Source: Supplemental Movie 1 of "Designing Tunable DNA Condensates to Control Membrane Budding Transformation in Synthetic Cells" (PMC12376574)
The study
The authors build cell-free condensates from Y-shaped DNA nanostructures (Y-motifs), which can phase-separate through short single-stranded overhangs. They give the DNA membrane anchors and test how the condensates behave with model lipid membranes.

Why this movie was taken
It belongs to the first experiments, on supported lipid bilayers (flat membranes on glass, 70:30 DOPC:DOPG). A fraction of the Y-motifs (10% in the main experiment) carries a cholesterol anchor. The sample was heated to 65 °C on a Peltier stage to disperse the DNA, then lowered to 40 °C and imaged by fluorescence confocal microscopy. Green is ATTO 488 on Y-motif strands, so it reports DNA; the membrane dye is not shown. Single panel. The printed clock runs from 0 to 5184 s (82 frames, about 64 s apart if evenly spaced). A scale bar is drawn without a printed length; the related figure uses 10 µm. The caption gives only the movie number; the anchored condition is inferred from the text, and the focal plane or projection is not stated.

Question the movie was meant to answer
How does the DNA signal on the membrane change over time in number, size, shape and position of any condensates?

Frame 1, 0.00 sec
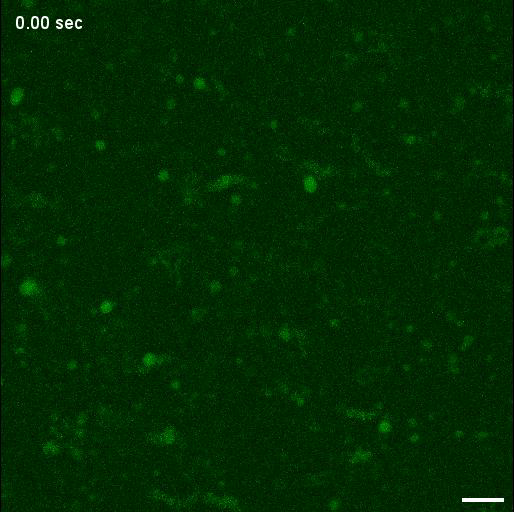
The system is a DNA material resting on a fluid membrane. Y-motifs are three-armed DNA junctions whose single-stranded overhangs pair weakly and reversibly with one another. Above the melting range of these overhangs the motifs disperse; on cooling, each can bind several partners, so they separate into DNA-rich condensates that stay liquid while the bonds keep exchanging. The cholesterol on a fraction of motifs inserts into the bilayer and should tether the DNA to it, although DOPG is negatively charged and repels DNA electrostatically. Because the lipids are fluid, anchored condensates could slide, meet and fuse in the membrane plane. The experiment probes whether they do so, and whether tethering changes their growth and shape.

At the clock's zero, the DNA has already begun to gather, so this is not a fully dispersed start. Compact, roughly round ATTO 488 spots, up to about 3–4 µm across if the bar is 10 µm, are scattered among many fainter ones, over a dim, even background that probably includes unassembled motifs. Fainter, ragged or elongated patches also appear, some beside round spots. These may be loose clusters of small condensates, DNA bound to uneven membrane, or material moving during the scan; a single frame cannot distinguish them, nor prove anchoring.

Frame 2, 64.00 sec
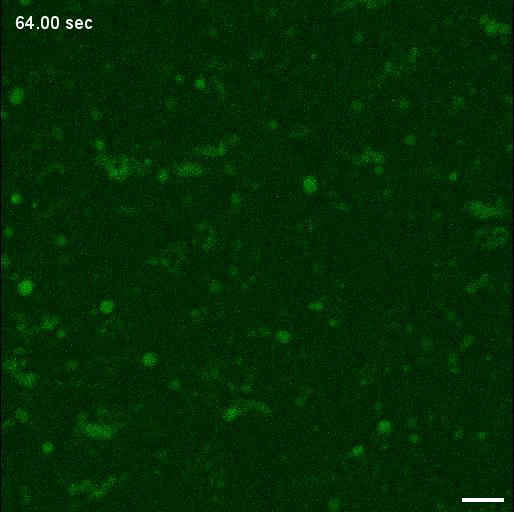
The DNA separates into two populations by mobility. Most of the larger round condensates stay within about 1 µm of their earlier positions (if the bar is 10 µm). A free droplet of about 3 µm in water would typically wander several micrometres in 64 s, so something holds these, most simply cholesterol anchors gripping the bilayer, though nonspecific adhesion or a defect pinning them could do the same. Several now have a cleaner round edge, and a few have lost the ragged material beside them. That fits surface tension rounding a liquid after it absorbs a neighbour, but the material may simply have moved away.

The ragged patches have mostly vanished, appeared or changed shape, so most are not DNA stuck to uneven membrane. They are probably weakly held condensates smeared while drifting during the slow scan. A loop-shaped patch and one ragged cluster do stay in place, so those two may be DNA held on membrane defects. A few compact condensates have also appeared where none was visible, probably by arriving from the solution or sliding in. No fusion can be followed directly.

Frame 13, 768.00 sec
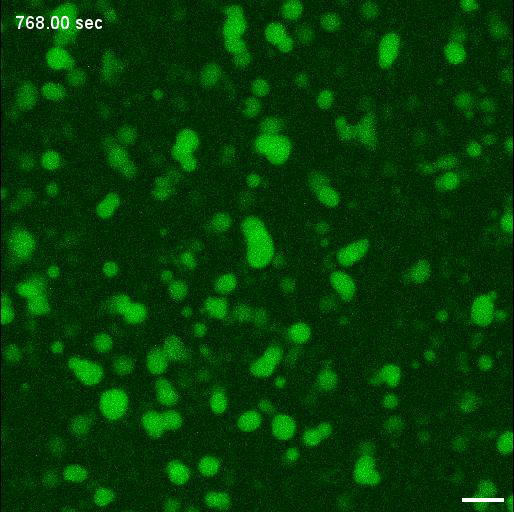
The DNA is building a dense layer of condensates on the membrane, mostly by delivery from above followed by local merging. Arrivals are modest until about 384 s, then surge from 448 s, and the DNA-covered area grows about fourfold by 768 s. Many condensates appear at nearly full size between frames, some first as a smeared patch that becomes compact one frame later, and afterwards hardly move, so they probably form in solution, sink and are captured. Short-lived patches are commonest during the surge, at 448–576 s, which supports reading most of them as condensates on their way in.

The settled DNA still behaves as a liquid: two touching condensates at 192 s form one oval by 320 s, which rounds only slowly, and a lobed one becomes nearly circular by 512 s. A bean-shaped body about 13 µm long (if the bar is 10 µm) arrives already elongated between 384 and 448 s and broadens only slightly by 768 s. Viscous DNA, anchors resisting edge movement, or both could slow this rounding.

Isolated condensates change after landing too. One present since the start widens in place from 2.6 to 3.6 µm by 448 s while dimming by a fifth, yet newcomers of similar size land sharp and bright. A focus shift should blur both, so the older drops are probably flattening as they wet the membrane, perhaps also taking up DNA.

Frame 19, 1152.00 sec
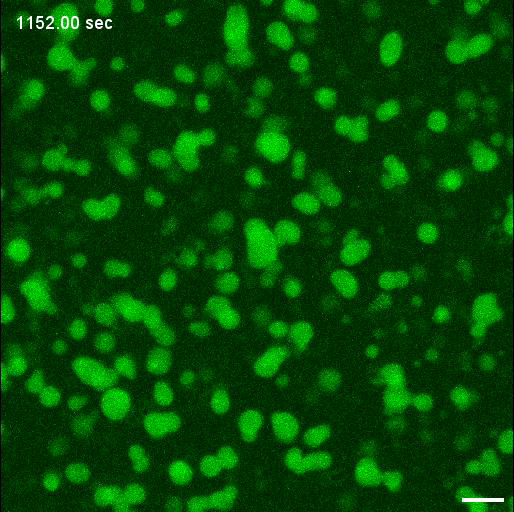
The DNA layer is now filling in faster than it can relax. Condensates keep arriving at nearly full size, many landing against settled ones, so pairs, short chains and branched clusters accumulate. One arrives beside the large bean at 896 s, with a small body between them, and is still joined only by a neck at 1152 s.

Merging still proceeds: a lobed body about 8 µm across (if the bar is 10 µm) becomes nearly round by about 960 s, and a side-by-side pair smooths into a bar. Yet several ovals of similar length, with no neighbour in contact, barely round over the same 384 s. The same DNA should have similar viscosity, so uneven grip on the membrane probably contributes, although hidden height differences could too.

Isolated condensates keep widening in place, typically by about a sixth within some four minutes of landing, and they dim slightly. Their summed signal does not fall, so they are not dissolving; spreading on the membrane, uptake of free motifs, or both would do this, though delivery and merging still supply most of the growth. Many of the faint bodies that stay put are therefore probably earlier arrivals that have become thin. One of them is a drop present since the start, now lying beside a brighter condensate that landed against it later.

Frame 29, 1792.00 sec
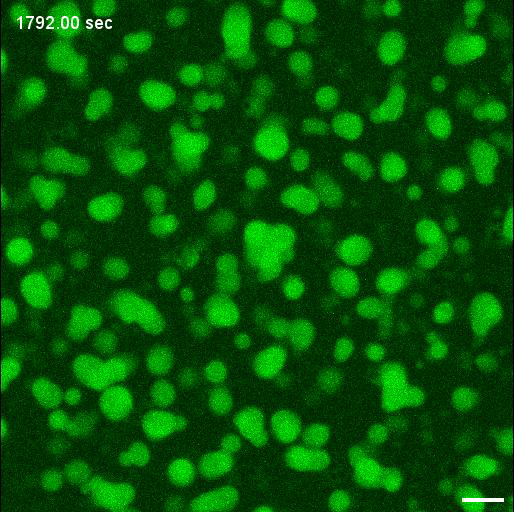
The DNA layer is now coarsening by fusion as the surge of deliveries subsides. Separate bodies are most numerous, roughly 150, near 1280 s, and then fusion begins to outrun arrivals. The overhang bonds exchange quickly enough for surface tension to turn earlier pairs and clusters into single ovals, although not all become round. A condensate that reached an oval near the large bean by 1280 s shares a waisted body with it by 1472 s and a smooth oval by 1792 s, giving a relaxation time of several minutes.

The bean gathers more than one neighbour. Its neck to the body beside it widens into a broad junction by about 1472 s, while two smaller bodies, one below it since about 1152 s and one at its flank by about 1344 s, are drawn in. The result at 1792 s is a three-cornered mass whose upper notch persists, as expected if relaxation slows with size. A few condensates still land, adding fresh irregular shapes.

The body beside that newly fused oval was bright when it landed and has since dimmed and widened, yet stays distinct. It has probably flattened, so the two may differ in thickness or be held apart.

One correction: several isolated ovals that barely rounded earlier are now visibly rounder. Strong pinning is therefore less likely for these; slow viscous relaxation, perhaps with weak membrane drag, suffices.

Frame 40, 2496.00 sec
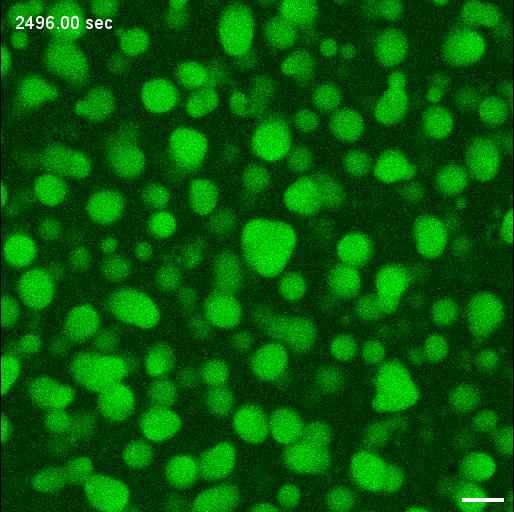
Surface tension is now reshaping even the largest DNA bodies. The mass built from the bean, its neighbour and two smaller bodies, still notched at 2048 s, has an almost flat upper edge by 2176 s and forms one rounded triangle about 13 µm across by 2496 s (if the bar is 10 µm). A branched cluster and a bent chain elsewhere follow the same course. Such full merging shows overhang bonds still exchange throughout these bodies; membrane anchoring, if present, slows rounding at most. Centres barely move, so fusion still depends on contact. New arrivals are now few and mostly small.

Contact in the image does not guarantee fusion: a small body landing between the fused oval and its faint neighbour joins the oval by about 2176 s, yet the faint one stays distinct. The faint one is probably a thin, flattened drop, so the two may meet only at a shallow edge.

Isolated condensates widen by roughly a fifth, with outlines still crisp. A small one that lands near 2112 s starts sharp and narrow, then widens and dims over the next minutes, as earlier ones did. Change that follows each drop's own age rather than the clock favours spreading on the membrane, with some DNA uptake possible, over a focus shift.

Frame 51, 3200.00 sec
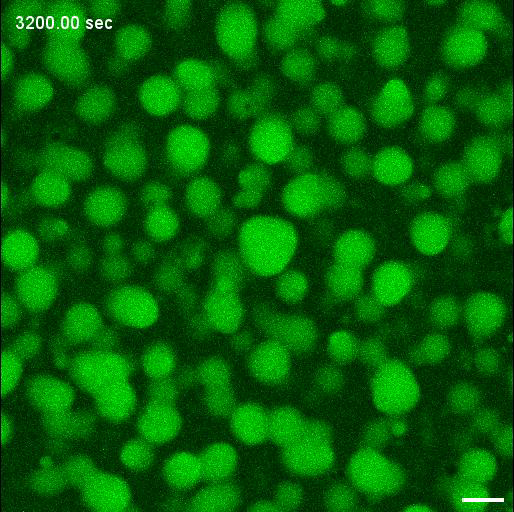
Surface tension keeps driving the DNA toward fewer, rounder bodies, with both neck closure and loss of pointed edges on show. A condensate with a small head loses its waist by about 2752 s, yet remains conical at 3200 s, while a similar pear-shaped body becomes nearly round. Several tapered condensates retract their tips, and the notched triangular one becomes a smooth oval, so any membrane anchors let the edge move. Centres still barely shift.

Only occasional small condensates arrive, some against or between settled ones; one bridges a bright body and its faint neighbour by about 3072 s. Large pairs also appear newly joined.

Nearly all larger isolated condensates widen by another tenth or more, while many small ones become broad and faint rather than shrinking. Ripening should shrink the small ones, so they are not mainly feeding the large. Small DNA-poor spots fixed in the layer stay sharp, under 2 µm wide, which argues against a lost focus. The condensates are therefore probably still flattening and spreading, and some new junctions may form simply because widening neighbours reach each other.

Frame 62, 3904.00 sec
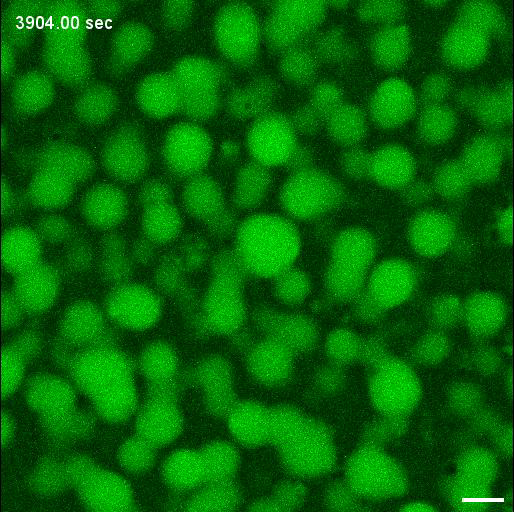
Surface tension is finishing fusions begun earlier, and no sizeable DNA body is seen arriving. The largest condensate, a rounded triangle at 3200 s, is nearly circular by 3904 s and about 15 µm across (if the bar is 10 µm). It also takes up a small droplet, which lies beside it at 3328 s, forms a bump by about 3456 s and disappears into the outline by the end. The conical body becomes a blunt oval, two small touching bodies make one oval by 3584 s, and a waisted pair approaches a bar. Overhang bonds are therefore still exchanging after an hour, though large shapes need many minutes to relax.

The bright body bridged to its faint neighbour now forms one tapered column, so their separation was only delayed fusion or has been closed by spreading.

Isolated condensates keep widening, by 5–10%, and their edges now soften. A tiny droplet landing near the largest body at about 3520 s still looks sharp, as do the fixed DNA-poor spots, so the likelier reading is that the drops' rims are thinning as they spread. Thin rims can overlap in the image before the DNA truly merges, so some newly closed gaps remain uncertain. Centres barely move, leaving fusion confined to neighbours.

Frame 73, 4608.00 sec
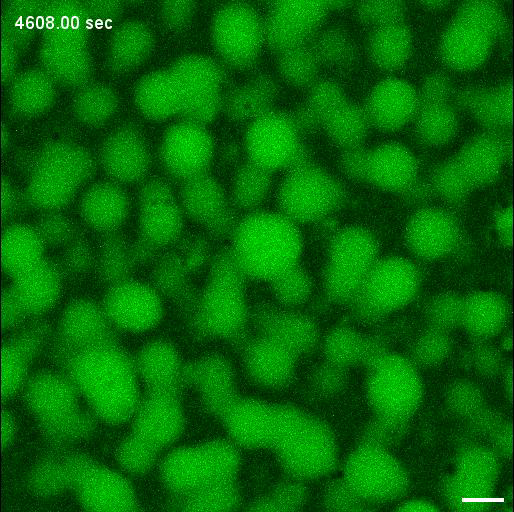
Surface tension is still turning joined DNA bodies into simpler shapes, now mainly by smoothing clusters already in contact. A notched cluster becomes a broad oval by 4608 s. The waisted pair loses most of its waist early, by about 4160 s, and two other touching pairs fill in to blunt bars by about 4352 s. The longest chain, over 25 µm from end to end (if the bar is 10 µm), smooths its waists but stays bent and elongated. Necks, being sharply curved, close first, whereas rounding a whole chain moves far more viscous DNA.

Supply from solution is nearly exhausted: only tiny new droplets appear, such as one about 2 µm wide near the largest condensate from about 4160 s, which stays separate and fades within some eight minutes. It is crisp when it appears, although the rims of the large bodies nearby are soft, so those rims are probably thin, spreading DNA rather than simply out of focus.

The largest condensate remains nearly circular, and its small neighbour now appears to touch it yet keeps its own outline. As both are widening, their thin rims may have met without fusing. Centres remain almost fixed.

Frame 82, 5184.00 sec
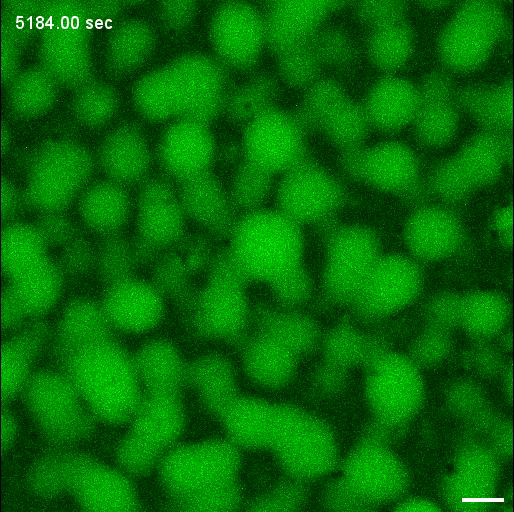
Surface tension is still smoothing the DNA slowly, while delivery from solution has practically stopped: I see no sizeable new condensate. A notched pair fills in to a blunt oval, and a waisted chain becomes an almost straight-sided bar. The overhang bonds therefore still exchange after about 86 minutes, so the DNA has not set into a gel. The long bent chain barely shortens, as expected when much viscous DNA must move, perhaps also against membrane drag.

The largest condensate's small neighbour now has a broader junction with it but still protrudes, so fusion is likely but unfinished; overlap of their soft rims could mimic this. A bright pair nearby keeps its notch.

Isolated condensates widen only a little more and dim slightly, as expected of drops whose spreading is slowing. Without a side view, their changing height is inferred, not seen.

Centres remain almost fixed: isolated condensates stay within about a micrometre or so of where they sat at 1152 s. The layer therefore ends crowded and unevenly sized, coarsening only where neighbours touch. That fits cholesterol tethering, but adhesion, crowding or the weight of large bodies could also hold them; anchor-free DNA would be the test.

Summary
Y-motifs bind one another through exchanging overhangs, so at 40 °C the DNA forms liquid condensates. Cholesterol probably tethers them to the bilayer, although the movie does not show the membrane. Small bodies and drifting patches were already present at 0 s, and most larger bodies stayed put by 64 s. Delivery dominated next: condensates arrived at nearly full size, probably sinking from solution, in a surge that began at 448 s and subsided after about 1150 s; sizeable arrivals were rare after about 2200 s. Many landed against settled neighbours and formed pairs and chains. Surface tension then closed necks and rounded edges; the bean, its neighbour and two smaller bodies became a rounded triangle by 2496 s and nearly circular by 3904 s. Isolated condensates also widened and dimmed in place throughout, probably by spreading on the membrane. Local fusion continued to 5184 s, leaving a crowded layer whose centres had hardly moved. The DNA therefore stayed liquid within bodies while whole bodies were held in place.

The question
The movie answers this partly. Separate bodies rise from roughly 35 at 0 s to a peak near 150 at about 1280 s, then fall to about 70 by the end as neighbours join; the late count is least certain because soft rims overlap. Sizes grow from at most 3–4 µm for round bodies at the start to about 16 µm for the largest (if the bar is 10 µm), by delivery, merging and in-place widening; bodies with no visible merger go from about 6 µm at 1152–1472 s to 10 µm at the end. Shapes pass from round spots to lobed pairs and chains, then to circles, ovals and bars. Positions barely change. Without a membrane signal, side view or anchor-free control, the movie cannot show that cholesterol causes the immobility or the spreading.

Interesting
1. Edges flow while centres stay fixed, and drops widen with age. Small newcomers land sharp and narrow at every stage through about 2100 s, then broaden and dim, while fixed DNA-poor spots stay sharp. That argues for wetting rather than focus drift; DNA uptake could add to it. Condensates of other kinds are known to wet lipid membranes (PMC11926106). I am confident of the pattern, moderately of the cause. Side views, and varying the anchored fraction, would test it.

2. Relaxation is slow. A body about 9 µm across took roughly 500 s to become a smooth oval, and the 13 µm triangle lost its elongation with a time constant near 1600 s, over 100 s per micrometre. Free Y-motif droplets at their transition temperatures have 0.9–26 s per micrometre, depending on overhang design (PMC10044877). Membrane drag is a good candidate, but the overhangs here may differ and bodies joined at different times. Fusion timing with and without membrane would decide.

3. Small DNA-poor spots persist at fixed places, some in gaps and one inside a faint body, while signal around them rises. They may be membrane defects or debris that exclude a thin DNA layer, or trapped solution. Confidence is low; a membrane dye would distinguish them.

